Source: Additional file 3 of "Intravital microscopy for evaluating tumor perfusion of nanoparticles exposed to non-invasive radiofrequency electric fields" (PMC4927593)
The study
The authors combine confocal intravital microscopy with a portable radiofrequency (RF) device, to film blood vessels of 4T1 breast tumours in a skin flap of living, anaesthetised Balb/c mice while the tumour is exposed to the RF field.

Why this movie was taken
It follows one tumour region during RF exposure (constant 50 W, about 5 min), after tail-vein injection of two fluorescent reagents: Alexafluor-647 albumin, a vascular flow tracer, and 10 nm quantum dots, a model nanoparticle. The two channels are merged in one panel, red and grey-white; the text does not say which colour is which reagent. The field includes vessels of regular and irregular shape. Each image is a thin optical section (16X water-immersion lens). Breathing and tissue movement can shift the view, and focus was adjusted by hand during filming. Frame interval and scale are not given, and no clock is printed.

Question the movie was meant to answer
Does the distribution of tracer and nanoparticles in and around the tumour vessels change during RF exposure, and if so where and when?

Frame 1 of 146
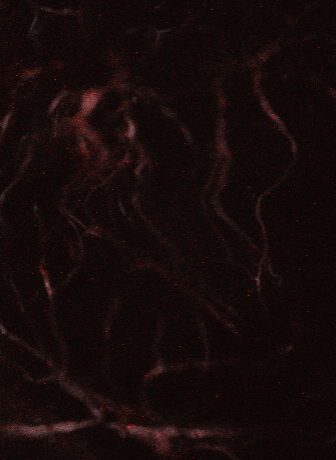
The blood of this 4T1 breast tumour carries two tracers from the tail vein into a mixed vascular bed: fluorescent albumin, which marks plasma, and 10 nm quantum dots standing in for a nanoparticle drug. Both are still mostly inside the vessels, since signal follows the lumens and the tissue between them is nearly dark.

A wide, straight vessel with a branching side vessel probably acts as a feeding or draining trunk. Long, thin, gently winding vessels of fairly even calibre run elsewhere, while one cluster is tangled, with abrupt swellings and dark gaps between its loops, as expected of tumour angiogenesis. Around this tangle the signal is hazier, which could mean early leakage or simply vessels just out of focus. Broken segments likewise need not be blocked, because a thin optical section cuts vessels that leave its plane.

In healthy vessels, endothelial junctions hold back most albumin and particles of this size. Tumour endothelium, in other work, is often gappy and poorly covered by pericytes, with sluggish, uneven flow. The experiment asks whether RF exposure, perhaps by mild heating, alters perfusion or wall permeability. Signal spreading into the dark tissue would suggest leakage; brightening confined to lumens would suggest altered delivery. One frame cannot show flow.

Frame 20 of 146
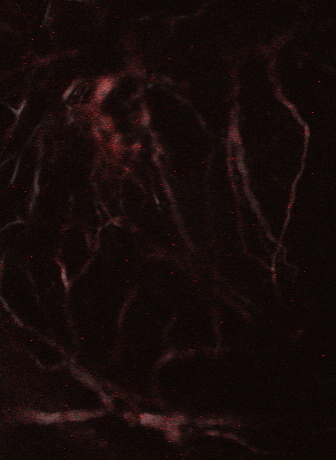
The tumour vessels keep both reagents largely inside their lumens, and I see no convincing RF-driven change in perfusion or leakage yet. Several vessels brighten together early on and then fade by the current frame, but their outlines shift too. That fits breathing or refocusing moving the thin section through the bed better than a surge of blood.

While the section passes through them, faint or broken segments join into continuous vessels. One of the long vessels resolves into two closely parallel branches meeting at a fork. This supports the earlier reading that gaps need not mean blockage.

The tangled cluster keeps its haze even when neighbouring vessels look sharp, and one reagent dominates there more than in the forked pair. Tracer already leaked or retained around gappy endothelium could explain this, as could dense capillaries at another depth. The haze does not advance into the surrounding dark tissue, so progressive leakage is not shown.

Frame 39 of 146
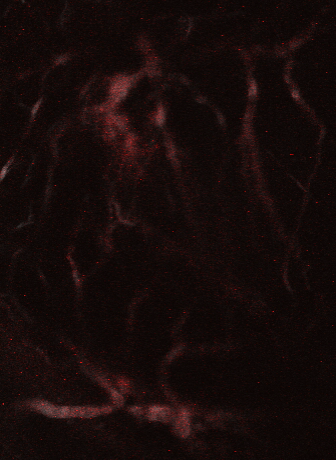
The tumour bed still holds the tracers mainly in its vessels, and what changes is best explained by tissue moving through the optical section, not by an RF response. The whole network drifts together, and fine branches below the tangle fade while wider vessels elsewhere fill in. The forked pair blurs into one broad band, which probably reflects defocus, since real dilation would not also soften the edges and hide the gap.

The new depth reveals more of the plumbing. A cross-vessel links the upper ends of the two long vessels, so with their convergence lower down they probably form a loop with parallel routes for blood. In the tangle, the swollen segment now runs continuously into a stem above it, around a persistently dark core.

A small patch dominated by one reagent appears beside the trunk's branch point and stays. It could be a local leak, but a vessel entering the plane is equally plausible. The tangle's haze softens without clearly spreading outward.

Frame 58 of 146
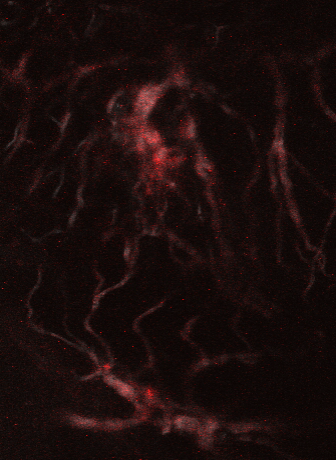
The lower tangle begins to hold more reagent, and refocusing alone no longer explains it. Early in this interval the forked pair returns to about the sharpness and brightness it had in the opening frames, which also supports defocus over its apparent dilation. At that same focus the tangle carries about half as much signal again of both reagents. It stays raised when the pair blurs and climbs further as it sharpens at the end. Slow loops filling, reagent sticking to the wall, or leakage just outside gappy vessels could each do this, although a tilted plane is not excluded.

The patch beside the trunk travels with the tissue, sharpens to a compact spot and nearly doubles in one reagent while the other hardly changes, so a trapped deposit or uptake by a perivascular cell is likelier than an expanding leak. A similar spot now marks the upstream junction of fine vessels, which lacked it when last in focus.

Winding fine vessels link the underside of the tangle to the trunk's side branch, so irregular and regular vessels probably share one circuit. A kink crosses the network every second frame and works its way down, as regular breathing would. The tissue farther out stays dark.

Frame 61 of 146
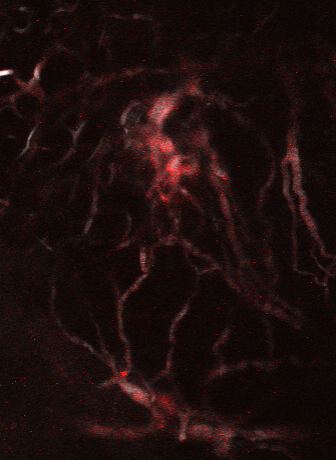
The tangle gains signal from both reagents, and sharper focus explains only part of it. The forked pair also brightens as it comes into focus, yet at the brightness the pair had in the opening frames the tangle now carries more than twice its early signal. Reagent is therefore probably collecting there, in slow loops, on the wall or just outside it, unless tilt favours the tangle. Its lobes gain definition, and one new spot appears just below and stays.

The junction spot near the trunk brightens further and stays compact, as a fixed deposit would, while the patch beside the trunk broadens and dims, probably because it slips out of focus; slight local spread cannot be excluded. The tissue beyond stays dark.

As the whole network slides through the thin section, the tracer-filled lumens also reveal more of the circuit. The thinner branch of the forked pair runs down, bends and appears to meet its partner again through fine vessels, so the two probably offer parallel routes. A second winding vessel reaches from the trunk toward the branches under the tangle, strengthening the idea of a shared circuit.

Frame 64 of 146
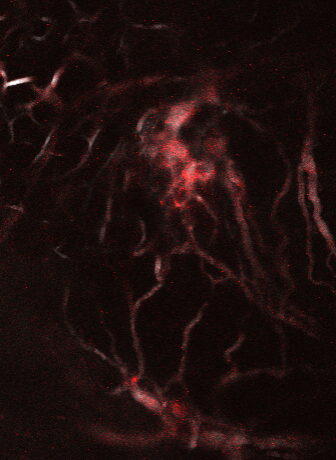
The tumour vessels still hold both reagents, and the strongest change is the animal's movement, probably a breath. The upper network, including the tangle and forked pair, abruptly slants and then regains its form within a frame, while the trunk is barely bent. Vessels would not remodel and recover together like that; tissue moving while the image was scanned line by line would look this way.

After it settles, the lower tangle resolves into small loops around dark centres, with its brightest spots on their rims. This suggests that the retained reagent lies in or along looped capillaries rather than in one diffuse pool, though the wall itself is not visible. A fine vessel leaving the tangle curves down toward the branches below, adding another probable link in the circuit.

The patch beside the trunk becomes compact again, so its earlier broadening was more likely defocus than spread. The surrounding tissue stays dark, with no progressive leakage shown.

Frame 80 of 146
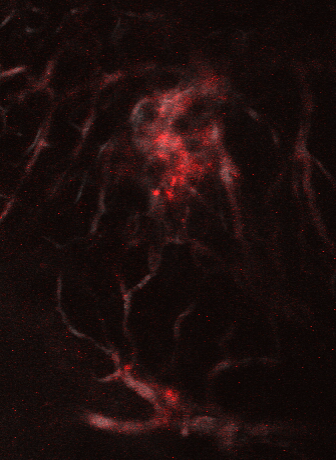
The tangle keeps gaining both reagents while its neighbours do not. Over the first half of this interval the forked pair stays sharp and equally bright, yet the tangle's signal climbs steadily by nearly a third. A change of focus should move both, so reagent is probably building up in or around the tangle's loops, although a local tilt could contribute.

Then the bed moves to another depth: the forked pair and the fine vessels under the tangle blur, partly return and fade again, which fits moving tissue better than closing vessels. Here the two reagents begin to part. One falls back in the tangle by about a quarter as the lumens leave the plane; the other hardly falls and remains in compact spots at the lower edge, even as adjoining capillaries dim. These spots no longer trace the loops clearly, so deposits beside the vessels, at leaky walls or in perivascular macrophages, now seem more plausible than reagent lining them; stagnant plugs remain possible.

The trunk's curved limb sharpens where it meets the side branch, and the patch beside it stays local as it sharpens. The tissue farther out stays dark. The rise occurs during RF exposure, but the movie cannot show that RF caused it.

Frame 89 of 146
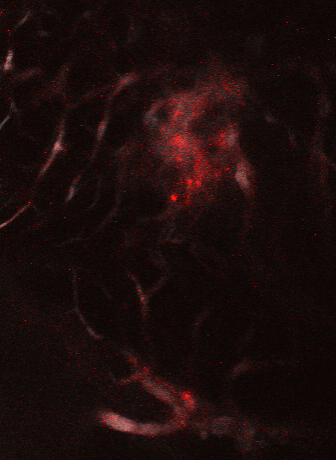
The tumour keeps its compact reagent deposits in place while the animal breathes. A kink shears the tangle and its flanking vessels roughly every second frame, each time lower in the network, and the vessels regain their form at once; such a rhythm fits breathing. The tangle's lowest bright spot comes through this near the same neighbouring spots, and it persists after the capillary beneath it fades. Cargo carried by flowing blood should not hold position like that, so a fixed deposit is favoured, at a vessel wall or inside a perivascular phagocyte. A stalled intravascular plug is still possible.

The tangle as a whole dims as it blurs, but one reagent loses less than the other, so the two continue to separate there.

Long vessels on one flank sharpen as the forked vessel on the other flank and the capillaries below dim, so the tissue has probably tilted as well as shifted depth. The winding vessel from the trunk's side branch now ends short of that branch, most likely because it leaves the plane.

A small focus beside the tangle's stem becomes more distinct, but refocusing could explain it. The surrounding tissue stays dark, and no RF-linked leakage or perfusion change is shown.

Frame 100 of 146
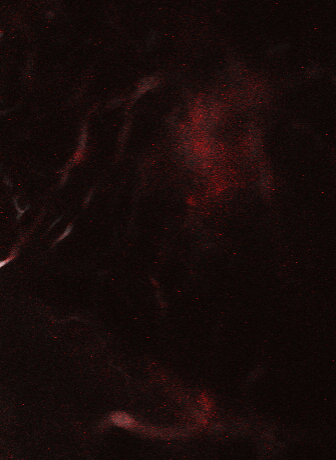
The tumour vessels keep their tracers for most of this interval, then nearly the whole bed dims abruptly at its end, most likely because the tissue leaves the focal plane. Lumens, the tangle and fixed deposits all fade together, whereas a washout should spare the deposits, and a simple stop in flow would leave tracer standing in the lumens. Meanwhile a small forked capillary and short segments beside the long vessels stay visible and filled, so the blood has not lost its tracer, although a filled lumen does not show that it is flowing.

Just before the fade, the tangle's lowest deposit stays compact while a fine capillary reappears directly beneath it and seems to lead up to it. That ties the deposit to this capillary, at its wall or in an adjacent phagocyte, but also keeps a lodged intravascular plug in play. The winding vessel briefly reaches the trunk's side branch again, confirming that its gap came from leaving the plane.

The blurred tangle now looks like a diffuse cloud without the deposit having dispersed, so haze alone remains poor evidence of RF-driven leakage.

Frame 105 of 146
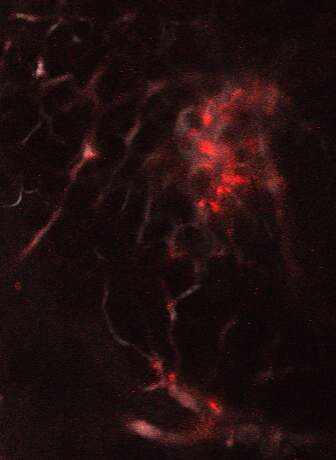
The tumour bed keeps its tracer: nearly every vessel that dimmed returns filled, confirming that the fade came from tissue leaving the optical section. The bed stays dim for several frames, then the trunk's side branch and the capillaries below the tangle sharpen first, and the tangle one frame later. Tilted tissue, or refocusing partway through a scan, would give that order; reperfusion is less likely, because the fixed deposits return along with the lumens. Filled lumens alone do not show how fast the blood is moving.

The tangle's cloud resolves into vessel loops around dark cores, with one reagent concentrated in compact clumps along them while the other outlines the loops more evenly. This mismatch suggests selective retention, probably at leaky walls or in perivascular phagocytes, though stalled intravascular plugs remain possible. The lowest deposit reappears atop its capillary, now with a close neighbour, and those beside the trunk and fine-vessel junction also persist. In the tangle, one reagent is now about twice as strong as the other, a wider split than before its signals began to part. The extra clumps may partly lie at this depth, and the outlying tissue stays dark, so an RF-driven spread is still not shown.

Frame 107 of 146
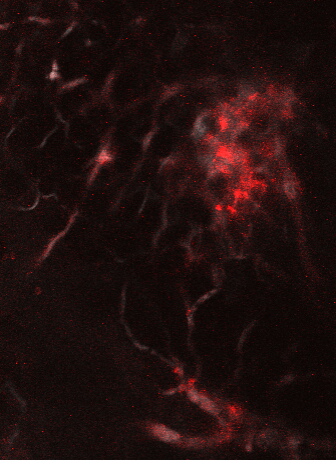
The tumour bed is again being displaced as a whole, probably by a breath, with no sign that its blood supply or vessel walls have changed. The upper network leans for one frame and then regains its form, ending up shifted together with the trunk.

The round capillary loop under the tangle loses most of its outline and only one side stays clear, while one long vessel develops a gap between its bright node and its lower stretch. Both remain filled on either side, so they have more likely left the thin section than closed. Meanwhile the trunk's side branch and curved limb join more clearly into a hairpin, supporting continuity between them.

The paired deposits at the tangle's lower edge keep their spacing as that loop fades, which favours fixed reagent at a wall or in phagocytes over cargo carried by flow. The patch beside the trunk softens again, as it did before when defocused, and the surrounding tissue stays dark, so RF-driven leakage is still not shown.

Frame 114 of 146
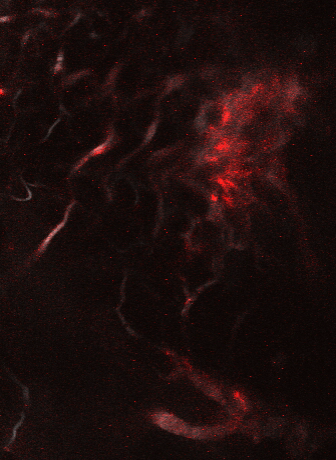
The animal's movement, probably breathing, keeps shearing the tumour bed, while its vessels stay filled and the tissue between them stays dark. The tangle and long vessels lean and recover three times, in every second frame, then distort again in the current frame, with the kink now lower in the network. One long vessel's bright node is drawn into an oblique streak, but the earlier rebounds argue against remodelling.

Depth has shifted too. The trunk's side branch and the fine vessels feeding into its junction dim, while a capillary on the far flank becomes more continuous, so tilt or refocusing explains this better than rerouted blood. The patch beside the trunk sharpens as the adjoining limb softens, which suggests that it lies at another depth, perhaps outside the lumen in a perivascular phagocyte.

The tangle's lowest deposit stays compact through every rebound, again favouring fixed reagent. A bright spot that comes and goes at the field's margin is probably tissue sliding into view. No RF-linked leakage or perfusion change is shown.

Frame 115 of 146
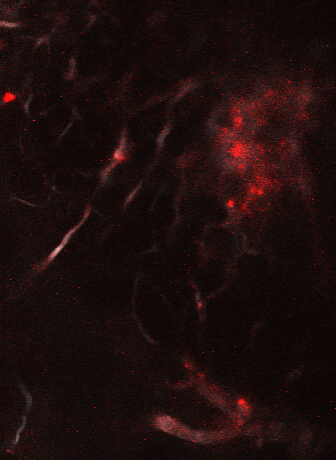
The tumour bed springs back from the distortion within one frame, confirming that breathing or a similar movement bent the image rather than the vessels themselves. The long vessel's node, an oblique streak a moment ago, is compact again, and the tangle's smeared clumps round up. Recovery is uneven: the tangle and long vessels end up displaced sideways much more than the trunk, so the tissue probably has not fully settled.

With less smearing, one reagent appears to bulge from one side of the node beyond the lumen marked by both. This hints at reagent held at or just outside the wall, though motion between channel acquisitions could mimic such an offset. The tangle's lowest deposit still caps its capillary. The spot at the field's margin is now fully in view, as expected of a fixed deposit carried in by the tissue; no lumen visibly leads to it, so a phagocyte is possible.

The hooked capillary on the far flank leaves only a short segment, probably through a depth change. The tissue between vessels stays dark, with no RF-linked leakage shown.

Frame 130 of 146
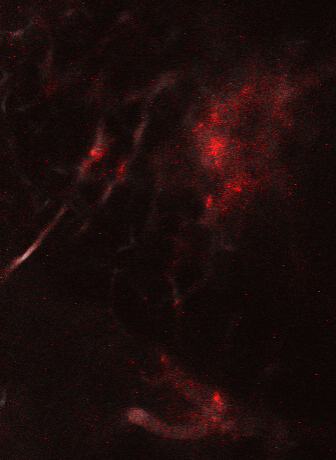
The long tumour vessel nearer the tangle gains a local concentration of one reagent, the clearest build-up so far. Where only a faint thread joined its two filled segments, this reagent first traces the thread, then strengthens about fourfold over some thirteen frames into an elongated focus that travels with the vessel. The bright node on the neighbouring long vessel keeps the same amount of this reagent meanwhile, and its other signal falls, so the section is not simply sharpening here. The same stretch had no such focus earlier, when this flank was last sharp. Retention at a leaky wall, in a perivascular phagocyte, or in a slow or partly blocked lumen fits best; a tilt bringing up an older deposit is less likely but possible, since the capillaries below the tangle and the winding vessel near the trunk fade over the same interval.

The tangle's lowest deposit lengthens along its capillary, which could be spread along a wall or lumen or a new depth. A spot on the tangle's inner flank sharpens and then softens, which argues for refocusing.

Breath-like kinks pass down the long vessels midway and reverse. The whole bed drifts sideways, carrying the marginal deposit out of view. The surrounding tissue stays dark, so a link to RF remains unproven.

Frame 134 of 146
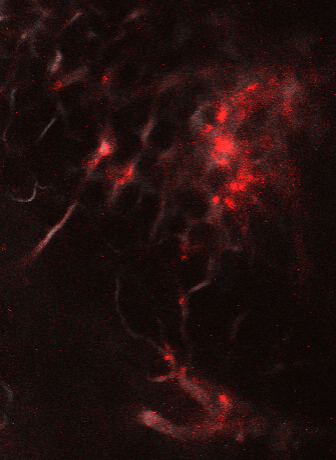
New deposits of one reagent now mark several vessels at once. The fine capillaries under the tangle, the winding vessel and its junction with the trunk's side branch return almost together in one frame, after a brief breath-like kink in the far long vessel. Tissue moving back into the optical section explains that better than flow restarting, because fixed deposits and lumens return at once.

This depth closely resembles one seen some twenty frames earlier, with the same far node, hooked capillary and tangle loops, so the two can be compared. The focus on the long vessel nearer the tangle was absent then and is now bright, near what looks like a branch point. Small spots also emerge on two flank vessels and beside the capillary loop, where there was at most faint haze, while the far node looks much as before apart from more of one reagent below it. Depth alone hardly accounts for so many separate sites, so real retention is likely, at leaky walls, in slow junctions or in perivascular phagocytes.

The tangle's haze resolves again into clumps of one reagent beside loops outlined by the other, and its lowest deposit is once more a rounded pair, so its earlier lengthening was more likely a depth effect. An RF link remains unproven.

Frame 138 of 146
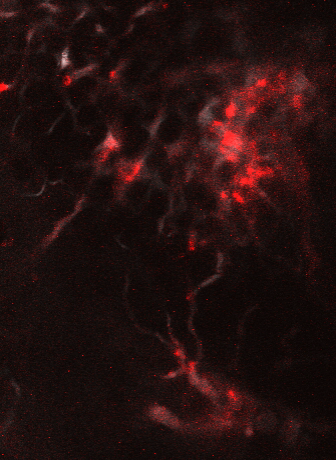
The tumour's new deposits hold and strengthen beside vessels that remain filled. The focus on the long vessel nearer the tangle looks tied to a real branch point: a fine capillary becomes continuous from it down toward the vessel below, while one reagent spreads to one side of the lumen, as retention at a leaky wall or in a perivascular phagocyte might look. It brightens by about a fifth while the node on the far long vessel does not, so modest further build-up is plausible, though a depth change could reshape it.

The small spots on the flank vessels and beside the capillary loop also stay fixed and become brighter and better defined.

Another breath-like shear comes first and reverses within a frame. Afterwards the far node has one reagent offset below its shared bright core, and this holds through three steadier frames, making motion between channels a weaker explanation than before.

The capillary loop under the tangle fades as a short branch emerges at the trunk junction, consistent with tilt. The tangle's paired deposits outlast that loop, and the marginal deposit returns with the sideways drift, both favouring fixed reagent. An RF link remains unproven.

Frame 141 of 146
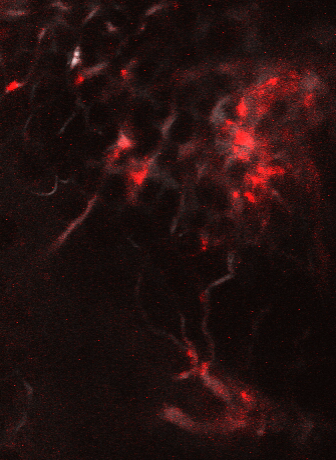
The tumour vessels stay filled, and the focus on the long vessel nearer the tangle looks increasingly like reagent held at a branch point. As the tissue drifts sideways, this focus changes over three frames from an oblique streak to a brighter, three-cornered patch, with the vessel entering above and a band outlined mainly by the other reagent leaving toward the capillary below. Its brightness rises by about a sixth, but the far node rises by nearly a tenth too, so most of this small step could be depth. A perivascular phagocyte at the fork, a leaky wall or slow flow at the junction could each hold reagent there.

A breath-like kink briefly bends that capillary and the far long vessel's lower stretch, then reverses. The far node's one-reagent offset outlasts it, again favouring real local retention over motion between channels. The tangle's paired deposits keep their spacing, and the marginal deposit moves fully into view with the tissue.

The tangle itself has stopped brightening. The darkest gaps between it and the long vessels carry slightly more of both reagents than when this plane was last sharp, unlike the tissue farther below; faint leakage or glow from the brighter vessels could do that. An RF effect remains unproven.

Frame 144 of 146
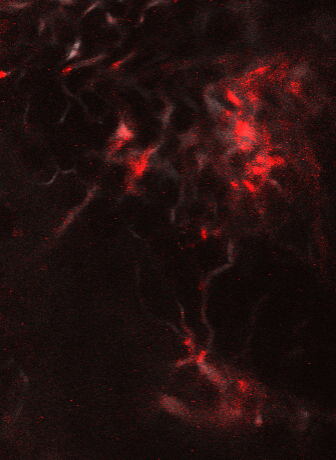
The tumour keeps its concentrated reagent where it was, and the focus at the long vessel's branch point now shows that its shape depends on depth and motion. After one steady frame, it dims and frays into thin arms, then returns bright as an oblique streak along the entering vessel. The three-cornered patch noted earlier was therefore not a stage of growth.

The brief depth change outlines rounded dark spaces with fine capillaries and turns the far node into a triangle with concave sides. Probably these spaces are adipocytes or tumour-cell clusters, and the reagent sits in the corners between them, where capillaries meet and perivascular phagocytes could lie. One reagent remains offset below that node, still favouring local retention.

One of the tangle's paired deposits fades and returns while its partner persists, so they probably lie at slightly different depths. A breath-like shear then stretches the tangle's clumps and carries the marginal deposit partly out of view. No spreading leakage or RF effect is shown.

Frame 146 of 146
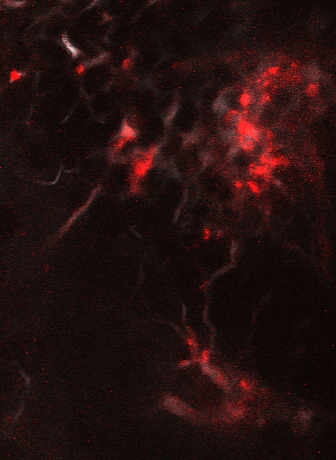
The tumour bed recovers from the last breath-like shear with its vessels filled and its retained reagent in place. The tangle's stretched upper clump becomes compact within one frame and stays so, while the marginal deposit slides back into view. Both of the tangle's paired deposits keep their spacing, the branch-point focus persists, and the far node keeps one reagent offset below its shared core, all favouring fixed reagent at walls or in perivascular phagocytes over cargo in flowing blood.

A small spot beyond the trunk's curved limb fades in the final frame while that limb stays filled, and a short vessel on the far flank opens into a curved segment. Slight depth changes explain both better than washout or new flow.

Overall, one reagent has built up at many separate sites. The tangle ends with roughly four times its early signal, and deposits mark vessel sites that were clean when in focus before. The tissue farther out stays dark, with at most a faint haze of both reagents in the gaps nearest the tangle, so broad leakage is not shown. The build-up falls within RF exposure, but without an unexposed comparison here it cannot be credited to RF.

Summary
Blood carries albumin and quantum dots through a 4T1 tumour bed in which even, winding vessels and a tangled cluster probably share a circuit with a larger trunk. No clock is printed, so times are frame numbers. At first both reagents mostly follow the lumens, and the tangle's signal is flat to about frame 44. It is raised at frame 46 and climbs between about frames 57 and 73, in both reagents, while a forked vessel pair beside it is no brighter than focus explains. From frame 74 the reagents part: one stays concentrated in compact clumps while the other falls back and outlines vessels more evenly. Deposits appear beside the trunk (from about frame 30), at its fine-vessel junction (by 58), and at a long-vessel branch point, flank vessels and the capillary loop (growing or revealed 117–136). They keep their place through regular, breath-like movements, so fixed reagent is likelier than flowing cargo. Focus and tilt alter what is seen, including the fade at frames 100–103, but do not explain the whole trend. Lumens stay filled whenever in focus; filled lumens do not report flow speed.

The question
Yes for distribution, no for cause. By the end one reagent is about four times stronger in the tangle than in the opening frames, and several times stronger at the trunk deposits. Comparing similar planes (frames 2–16 with 60–73, and 105–113 with 134–146) makes real accumulation likely, though tilt is not fully excluded. The bright haze around the tangle grows with it, and the darkest gaps nearby gain a little of both reagents late on; tissue farther out stays dark. The movie cannot show that RF caused this, because circulation time alone could do so and there is no unexposed comparison here. In related 4T1 work with such a platform, albumin left vessels within 4.5 min of RF exposure but not during 30 min without it [PMC4550384]. The movie also cannot say which reagent accumulates, since the channel identities are not given.

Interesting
1. The two reagents separate. In the tangle their ratio holds steady to frame 73, then shifts by about half by frame 105 toward the one that forms fixed clumps. This could mean selective trapping at leaky walls or uptake by perivascular macrophages. I am fairly sure of the mismatch, unsure of its cause; depth may contribute. Test: identify the channels, label macrophages and endothelium, and image z-stacks with and without RF.

2. Several deposits sit at vessel junctions: the trunk's fine-vessel junction (58–146) and a long-vessel branch point (growing from about 117). Both sites were clean when in focus earlier. Slow flow, weak junctions or resident phagocytes could favour retention there. Moderately sure of position. Test: map flow speed with labelled red cells, then stain for VE-cadherin, pericytes and macrophages.

3. Fine capillaries outline rounded dark spaces beside the retained reagent (by frame 144). These may be adipocytes at the tumour margin, with phagocytes in the corners between them, or tumour-cell clusters. Low confidence. Test: a lipid dye, fluorescent 4T1 cells and matched histology.

